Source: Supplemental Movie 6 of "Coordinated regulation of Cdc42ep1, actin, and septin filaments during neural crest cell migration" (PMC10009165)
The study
The authors disrupt septin filaments and the Cdc42 effector protein Cdc42ep1 in cranial neural crest cells of Xenopus laevis frog embryos and examine cell migration and the actin cytoskeleton.

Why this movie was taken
It is one of a set of explant tracking movies comparing control, single-knockdown and double-knockdown cells. Here embryos received 5 ng Cdc42ep1 morpholino plus 5 ng Septin7 morpholino, a partial dose of each. The neural crest was dissected and cultured on fibronectin. Green is H2b-EGFP, marking nuclei. Nuclei were detected and tracked with TrackMate; the magenta circles appear to be its detections and the coloured lines its tracks (the colour code is not stated). Single panel, spinning disc confocal, one frame every 5 min for 4 h; printed clock 0 to 240 min. Scale bar 50 µm.

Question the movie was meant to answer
How do neural crest cells in an explant move, in speed, persistence and direction, when both proteins are partially knocked down?

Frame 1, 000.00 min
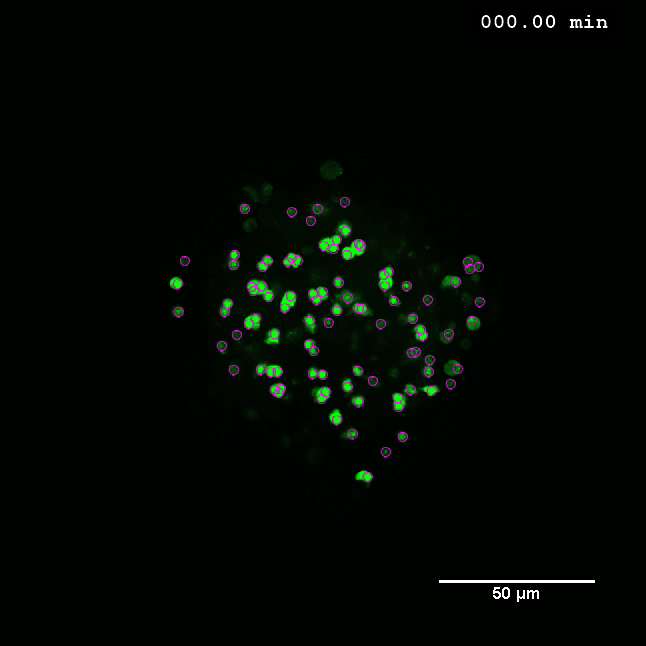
These are cranial neural crest cells from a *Xenopus* embryo, explanted onto fibronectin, with H2b-EGFP marking chromatin, so only nuclei report where each cell is. Normally, such cells grip fibronectin through integrins, spread, and extend Rac- and Cdc42-driven protrusions. In other crest studies, contact inhibition of locomotion turns protrusions away from neighbours, so rim cells lead outward and the sheet disperses, while co-attraction limits scattering (PMC4152153). Septin7 is a core subunit of septin filaments, which scaffold cortical actin and myosin; Cdc42ep1 is an effector that links active Cdc42 to septins and actin. Partial loss of both tests whether they act together: if they do, speed, persistence or outward direction should suffer.

At time zero the explant is still one roughly rounded group, its nuclei packed in the interior and sparser toward the rim, with a few at the far edges that may mark early spreading. No tracks exist yet, so motility cannot be judged. Most nuclei sit in touching clumps of two to four lobes, and only about 40% stand alone. In the control explant of the same study, with a similar number of nuclei over a similar area, about 85% stand alone and evenly spaced. The clumps could be adhering or overlapping cells, lobed nuclei, or cells with more than one nucleus; detections are therefore not a cell count. A few larger, faint, rounded bodies near the edge are probably loosely attached, unhealthy or out-of-focus cells.

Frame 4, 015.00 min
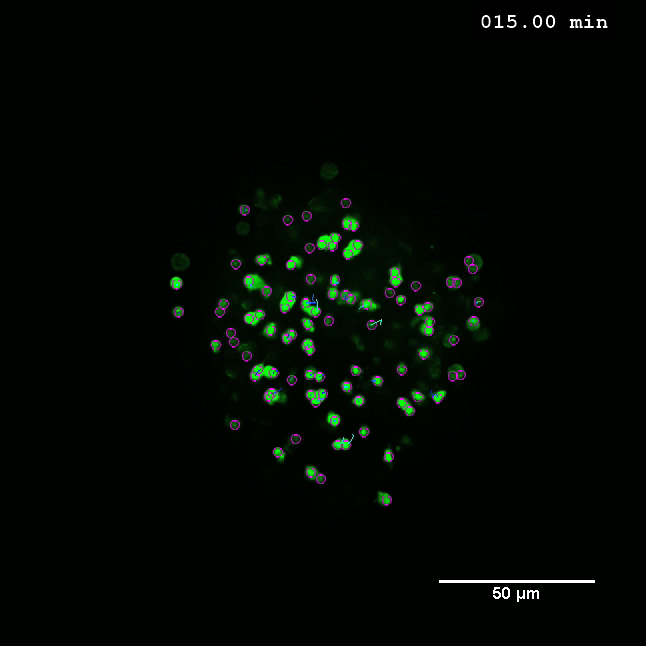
The explant is starting to spread, and its cells can clearly still move on fibronectin despite the partial double knockdown. Movement is strongest at the lower rim, where the outermost nucleus advances outward in two 5 min steps, at about 0.9 µm/min by the printed bar, changes shape as it goes, and then stops gaining ground and slips sideways by 15 min. Behind it, several nuclei that were dim or undetected brighten near the same margin. These cells are probably flattening onto the substrate and bringing their nuclei into the focal plane, so their appearance is not all sideways travel. Some lobed pairs on the opposite flank from the two isolated edge nuclei also shift slightly outward together.

Interior nuclei mostly jostle in place, as expected where neighbours on every side limit protrusion. The isolated edge nuclei stay put, and the faint round bodies barely move, supporting weak attachment or poor health.

Tracks are few, short and sometimes hooked, so persistence cannot be judged yet, and any knockdown defect needs the control movie.

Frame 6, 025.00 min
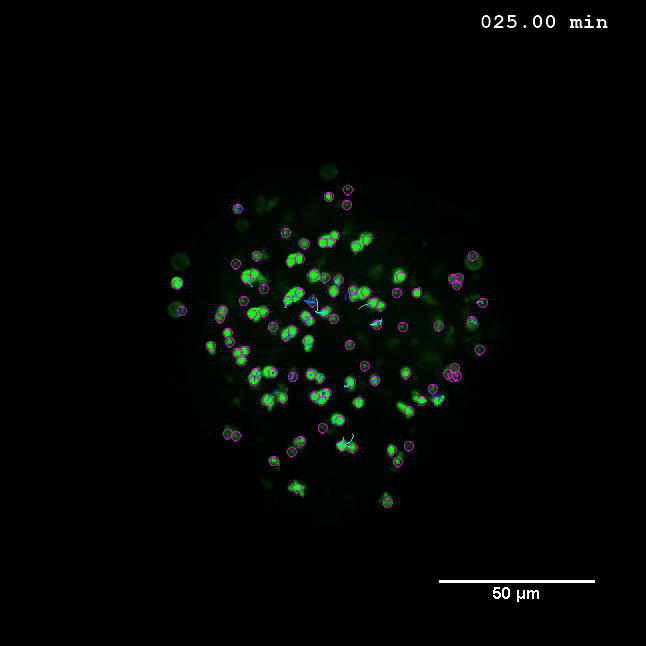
The explant keeps spreading, but its cells move in bursts and not at a steady pace. At the lower rim, one lobed nucleus jumps more than a nuclear width outward in one 5 min step and then nearly stops, while the previously advancing outermost nucleus barely moves. This is consistent with cycles of protrusion, adhesion and cell-body contraction; because septins support cortical actomyosin, the knockdown could alter that rhythm, but uneven movement is also common in normal crest.

Inside the opposite flank, several bright nuclei disappear between 20 and 25 min without visible paths away, while others brighten at the top and left margins. Cells probably moved vertically through the optical plane as the mound flattened, which breaks tracks and makes speed harder to measure.

One isolated edge nucleus gives way in place to a faint round body about twice as wide and less than half as bright. Defocus, as the cell rounds or shifts out of the optical plane, is the simplest reading; dispersal of histone label in a deteriorating cell remains possible. The extra detections on other faint bodies are not new cells.

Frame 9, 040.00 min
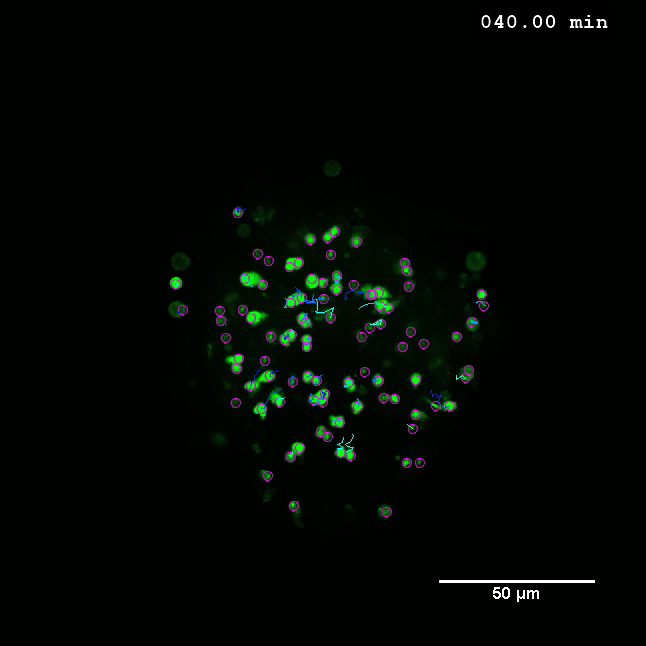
The explant is still spreading, and movement now has a clear outward bias around its lower half. At the lower rim, the lobed nucleus that had paused advances again by more than a nuclear width, and the outermost nucleus moves outward about one width. Nuclei on the lower left and lower right also shift outward, while those between them barely move. Outer cells protruding into free space would do this. Contact inhibition may steer them, but nuclei alone cannot show it; what the movie shows is that partial double knockdown has not abolished the outward bias.

Near the lower rim, one touching pair moves outward together on nearly parallel tracks. They could be adhering neighbours or a single cell with two nuclei; septins support cytokinesis in many animal cells, so failed division is possible, but without a membrane marker this is a guess.

Nuclei at the upper margin dim by 30 min and recover by 35. Such quick reversal suggests focal fluctuation, weakening my earlier reading that disappearing nuclei mainly reflect mound flattening. The isolated edge nucleus and faint round bodies remain nearly stationary.

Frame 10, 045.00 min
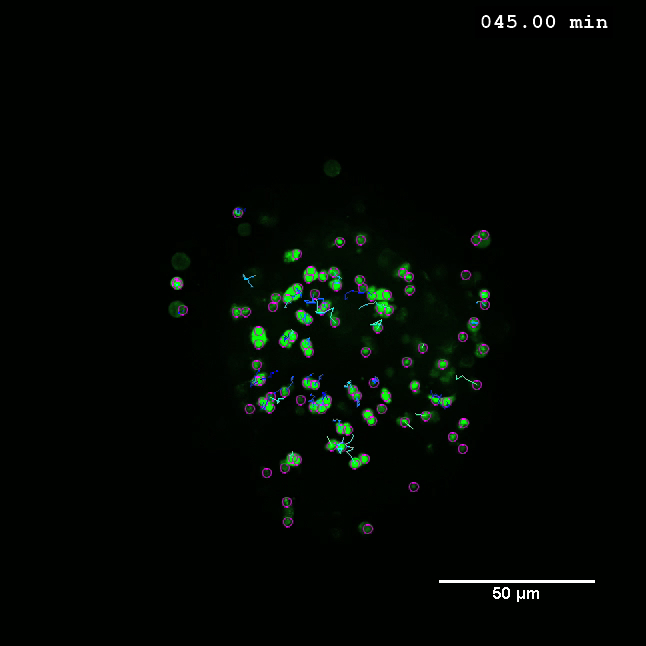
Outward movement now includes cells behind the rim as well as those at the edge, and much of it is shared. Near the lower rim, three touching groups lying one behind another are displaced obliquely outward by nearly the same vector, well over one nuclear width, in a single 5 min step, so each ends up where the next had been. A common displacement of a cohesive sheet, pulled by its rim or released from a weak adhesion, explains this more simply than each pair crawling or following independently. The tracks cross here, and TrackMate has probably joined nuclei from different pairs, which would distort persistence.

Lower-left nuclei move outward the other way, so the lower half is fanning out. The outermost lower nucleus is displaced by over two nuclear widths, about half of it sideways, if it is the same cell. Some right-flank nuclei also move outward, but a neighbour moves inward, so the direction is only a bias. Interior clumps mostly jostle.

Bright nuclei at the upper left disappear and a track ends there without a visible path, probably through a change in focus. On the right, a faint round body has apparently shifted upward after staying still, consistent with loose attachment and passive drift.

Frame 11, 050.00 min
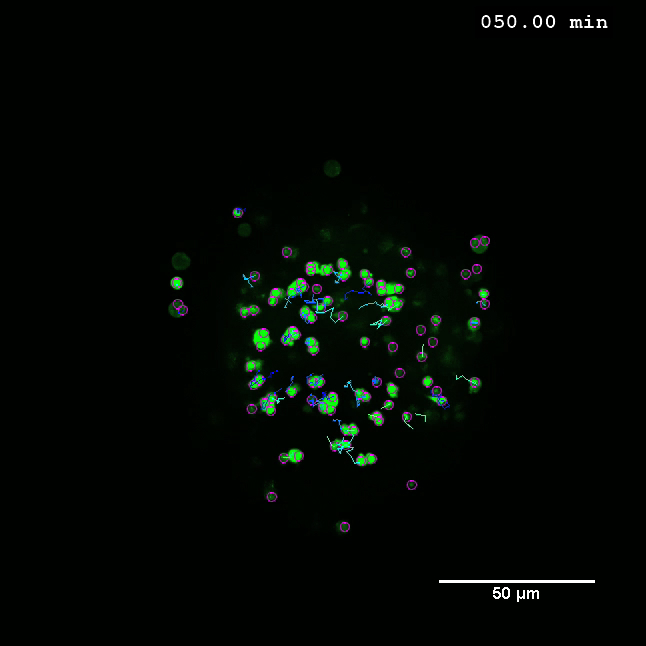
The main cell mass shifts together over these 5 min, so much of the motion now is probably tissue-scale and not independent crawling. Many nuclei in the interior and lower half move rightward by roughly half a nuclear width to one width, and those in the upper half also move upward. The isolated left-edge nuclei, the faint bodies there and several right-flank nuclei stay put, which argues against stage drift. A mound pulled by unequal traction, or sliding where it is weakly anchored, would do this; actomyosin tension across cell contacts could transmit it, but neither is visible.

The lower touching groups keep moving together but now mainly sideways, so outward advance pauses there while the shared displacement continues. Dim nuclei vanish at the lower right and lower left, while one returns where the upper-left track had ended, supporting focus change over cell loss. The outermost lower nucleus is again displaced sideways by over two widths, so it may be a different cell.

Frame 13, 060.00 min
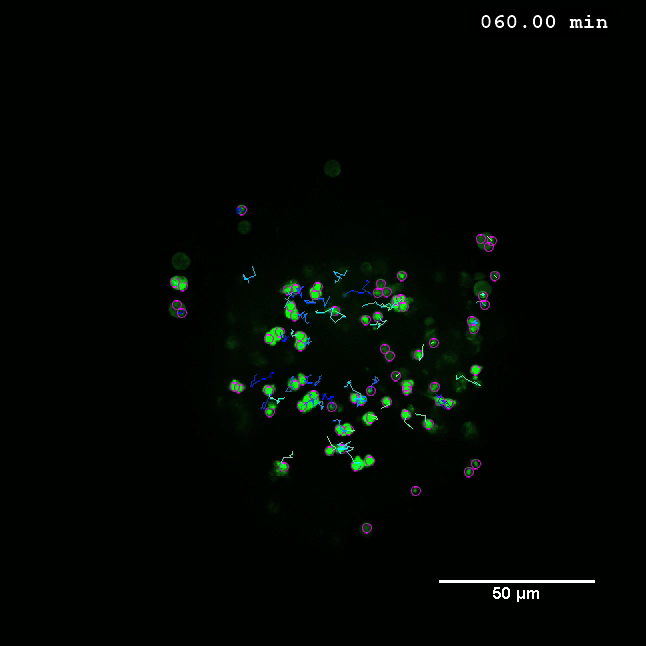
The shared shift reverses and the explant may briefly widen. The mass slips back by about a third of a nuclear width by 55 min. Between 55 and 60 min most nuclei in the lower-left interior then appear over one nuclear width farther left, while several on the right move slightly right or stay put. The faint left-edge bodies barely move, so stage drift is unlikely. Outer cells may be pulling neighbours through adhesions, or contractile tension may have been released; with only nuclei labelled, both are guesses. Because the 50 min shift is undone, it was probably elastic or passive and not sustained migration.

In the same step, many upper and left-margin nuclei vanish and their tracks end. Such synchronous loss shows a change in focal plane, which may also make different nuclei look like displaced ones, so the size of the leftward jump is insecure, most of all in the upper-left interior.

The lower-left nuclei advance outward, but the outermost lower nucleus slides about two widths sideways, suggesting motile cells with imperfect outward direction. The isolated left-edge nucleus now appears paired; a second nucleus entering focus is as plausible as division, since no mitotic figure was seen.

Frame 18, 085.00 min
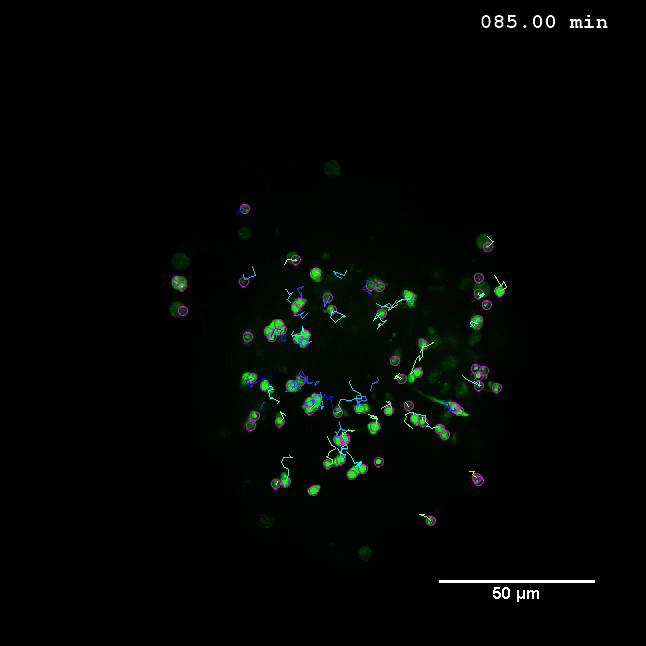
A cell on the lower right has polarised, the first sign of cell shape in this movie: its nucleus moves outward by about one nuclear width and becomes elongated, while a thin process lengthens behind it, back into the explant. Diffuse H2b-EGFP outside the chromatin probably fills the cytoplasm. The process is probably a rear still stuck to fibronectin or a neighbour. Detaching it requires actomyosin contraction, which septins can support, so the knockdown might delay retraction, but control crest cells also form tails and one cell proves nothing.

Two nuclear groups just below it also advance outward, as does a lower-left nucleus, whereas another rim nucleus slides sideways and one right-interior nucleus moves inward. Directed motion therefore remains local. Left interior nuclei swing back by 65 min and then mostly jostle, so the widening I described at 60 min was largely transient. Upper nuclei reappear at 65 min and dim again by 70, supporting focus changes. The dim outermost lower nucleus may have become a larger, faint body, though its identity is uncertain.

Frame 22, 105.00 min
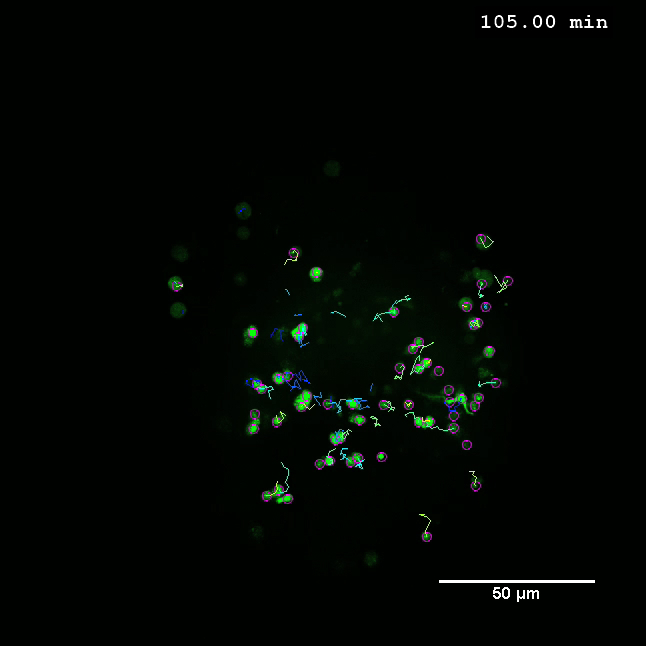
Outward dispersal continues, but only among a few lower-rim cells. The polarised cell reorganises without going far: its nucleus rounds up and creeps sideways along the flank by about one nuclear width over 20 min, while a curved process lengthens on its outer side. The rear process dims but remains throughout. A second process without rear release or real advance fits slow tail retraction, perhaps from weakened actomyosin, though controls must decide and the new process could belong to a neighbour.

A nearby touching nuclear pair moves outward and apparently separates, so these were probably two neighbouring cells and not one lobed nucleus. Lower-left nuclei also advance; between 95 and 100 min, a bright untracked nucleus probably moves along the rim toward them at about 2 µm/min by the printed bar, then slows on arrival, so TrackMate misses some of the fastest motion. Pairs behind this rim mostly jostle.

Several upper-interior nuclei vanish together at 90 min and mostly stay absent. The isolated left-edge nucleus, which does not move, fades by more than a third over the same interval, so the focal plane is probably changing. One upper-left nucleus is replaced by a larger, faint body, consistent with defocus or deterioration.

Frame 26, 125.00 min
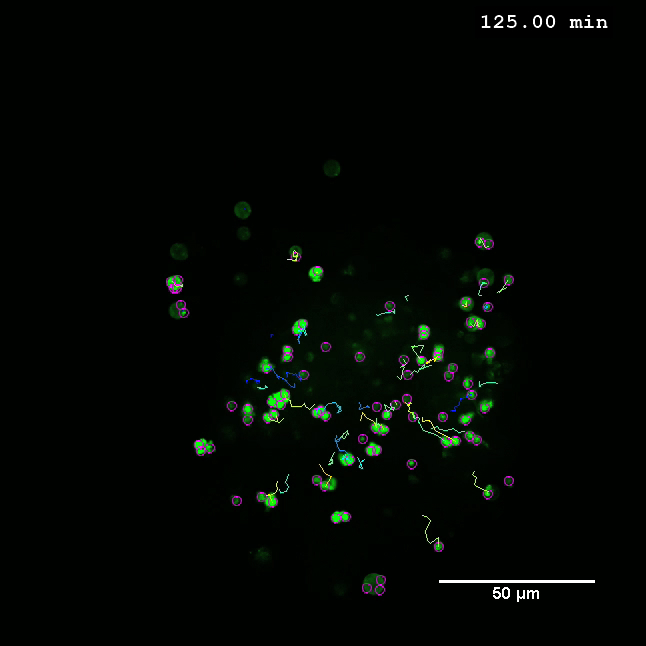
Some cells now move far and straight, so these partially depleted cells can sustain directed migration. A lower pair probably travels outward by about six nuclear widths in 20 min without reversing, close to 0.95 µm/min by the printed bar and almost a straight line. A left-interior clump moves left by two to three widths, and a lower-right pair moves obliquely outward by three to four. Their diverging paths rule out drift and fit movement into free space; whether neighbour contact steers it cannot be seen. Touching lobes travel together, as adhering cells or one lobed nucleus would. TrackMate leaves the lower pair's old track behind, so the fastest, straightest motion goes unrecorded.

The polarised cell's nucleus creeps another one to two widths sideways, not along its curved process, which weakens my reading of that process as a new front. By 120 min the rear process has faded and the curved one is short. Both are missing at 125 min, but many nuclei across the explant brighten in that same step and the isolated edge nuclei become sharp again, so the focal plane has jumped and retraction cannot be separated from it. The edge nucleus that had become a faint body is compact again: that was defocus and not a dying cell.

A faint body beyond the lower rim moves outward about eight µm by the printed bar, mostly after 110 min, so some such bodies may be living cells, or loosely carried ones.

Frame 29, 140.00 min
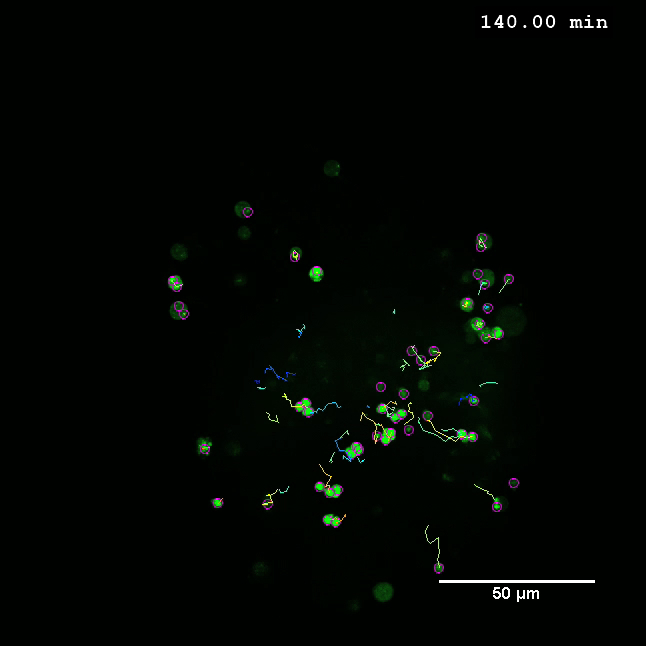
Rim cells keep dispersing, and at least some now hold their polarity for 15 min. The leading lower nucleus advances about two nuclear widths in three fairly even outward steps, and the lower-right pair continues away from the interior at a similar pace. The leader has no labelled neighbour nearby, so persistent polarity may sustain its motion, though unseen protrusions could still touch. The lower pair that had run so fast does the opposite, gaining only about one width in 15 min, so fast and slow phases alternate in the same cells. Partial loss of both proteins therefore leaves a working front-rear axis in these cells. The leader's speed is about 0.5 µm/min by the printed bar, but that bar makes nuclei only about 3 µm wide, suspiciously small, so true speeds are probably several-fold higher. Single crest cells are modelled at about 3 µm/min (PMC4152153).

A lower-left nucleus brightens and shifts outward, then stalls, while central clumps mostly jostle. Between 135 and 140 min, many interior and left nuclei vanish together with the background haze, indicating focal change. A left-interior trio's largest outward shift falls in that same step, so it is less secure. The faint body below the rim continues outward while other faint bodies stay put, leaving crawling or local carriage possible.

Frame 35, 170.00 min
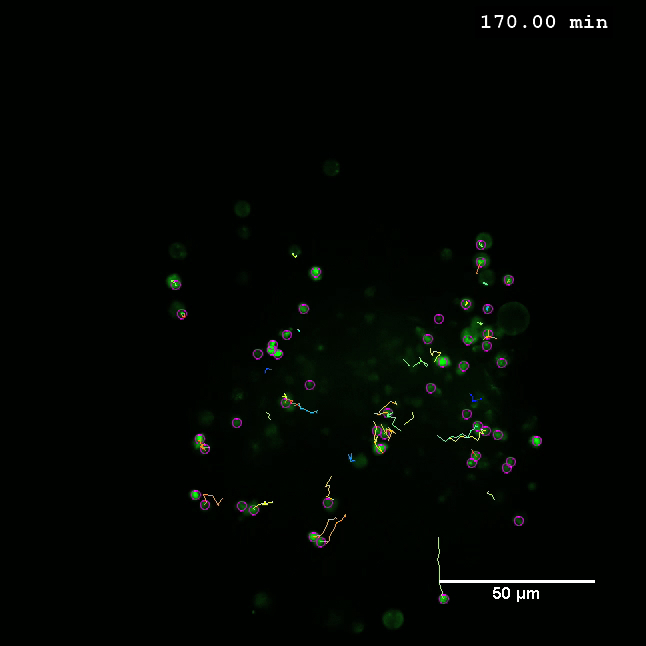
Outer cells keep dispersing, but at different paces, so polarity persists better than speed. The leading lower nucleus continues outward without reversing, its steps shrinking to about half their earlier length by 155-160 min and recovering only slightly. The lower pair advances until about 150 min, then creeps. A lower-left nucleus does the opposite, sitting still until 150 min and then moving outward about two widths by 165. Weaker traction or slower release of adhesions could produce such phases, and depleted septins could contribute, but control crest also pauses.

The faint body below the rim keeps moving outward, now about nine µm by the printed bar in 30 min. With no visible carrier, this favours a living migrating cell and weakens my reading of every such body as deteriorating.

Between 160 and 165 min, several interior lobed nuclei become dim, rounded blurs in place while dim nuclei appear across the upper right. This indicates a focal change, so broken tracks and many new detections there are not migration or division.

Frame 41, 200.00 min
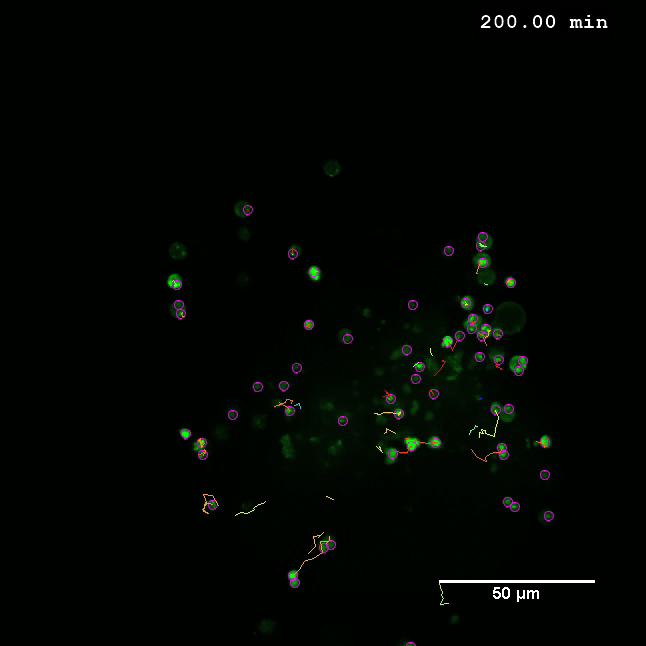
Outer cells are now dispersing along several routes, and their pauses prove temporary. The lower pair, which had crept since 150 min, resumes and travels outward by about four nuclear widths. A nucleus behind it advances a similar distance into the space it left, supporting following or entry into freed space, though no contact is visible. Right-flank nuclei also spread outward, so dispersal continues on opposite sides.

Direction is less secure. The leading lower nucleus turns sideways by 180 min, then loses detection; a dim nucleus farther out could be the same cell. On the left rim, a bright nucleus probably moves along the edge by about six widths, mostly between 185 and 195 min, without a track, so speed is underestimated.

Centrally, a lobed nucleus moves steadily away from its neighbours, showing that interior cells can also migrate. Several upper-right interior nuclei brighten together at 190 min and mostly vanish by 195, indicating focal change. The moving faint body reaches the field edge, still consistent with a living cell.

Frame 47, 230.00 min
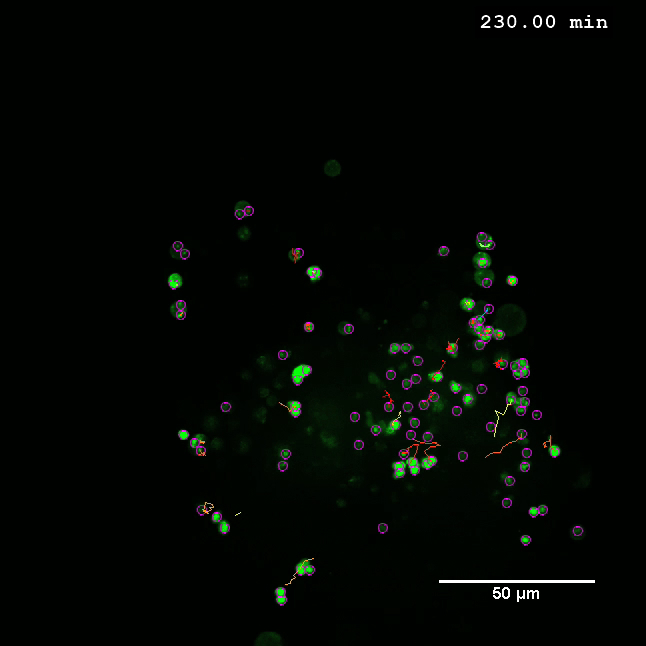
The explant's edges keep dispersing while an interior group tightens, so adhesion or co-attraction may still act alongside outward movement in these partially depleted cells. The three central lobed nuclei drift outward together by almost two nuclear widths, and the gaps between them shrink, mostly after 210 min. The nucleus I described at 200 min as moving away from its neighbours has therefore come back, so its movement was not sustained dispersal.

On the lower right, a pair and a farther nucleus both travel outward by about three widths. The lower leading pair advances about two widths, and the nucleus behind it about three, narrowing the gap. That strengthens following or shared direction, though contact remains unseen.

A left-interior lobed nucleus enters focus by 210 min, brightens, and moves up and left by nearly three widths without a track. Many dim central nuclei gain detections in place, probably through focus, and do not indicate division. Any effect on speed still needs controls.

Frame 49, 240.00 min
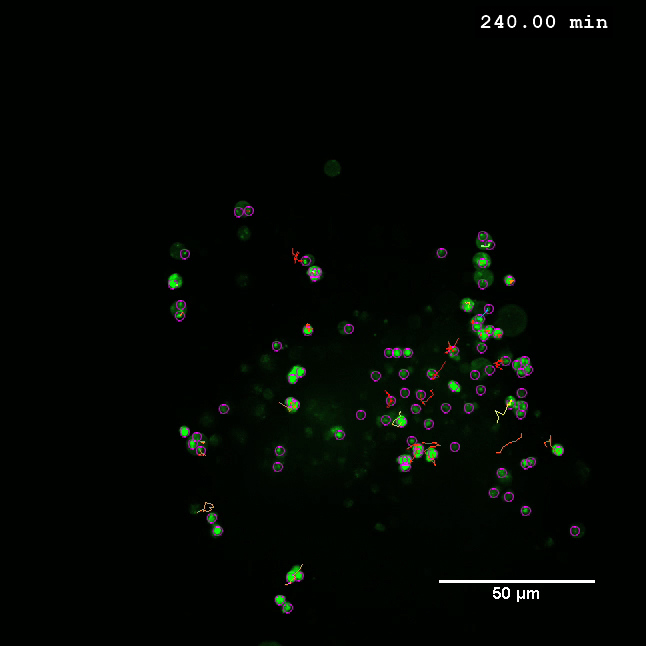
At the end of the recording, the explant still combines outward crawling at its edge with elastic-looking recoil inside. The three central lobed nuclei hold position or creep outward until 235 min, then swing back inward by about one to two and a half nuclear widths by 240, together with several dimmer neighbours. Edge nuclei do not share this shift, so stage drift is unlikely; contraction transmitted through cell contacts, or release of weak adhesions, could cause it. The group's earlier outward drift was therefore largely transient, although rising interior haze means focus may contribute.

The lower leading pair advances less than one nuclear width and reorients, while the nuclei behind move slightly farther and narrow the gap again, supporting following. Lower-right nuclei vanish and return, so their paths are insecure.

Over four hours, partial double knockdown leaves motility, local directionality and group behaviour intact in at least some cells. The control explant differs in persistence more than in speed: its nuclei fan out on long, nearly parallel tracks, covering about 70% of their path as net displacement over half an hour, against about 43% here at a similar path speed. One explant per condition, focal jumps and broken tracks limit that comparison.

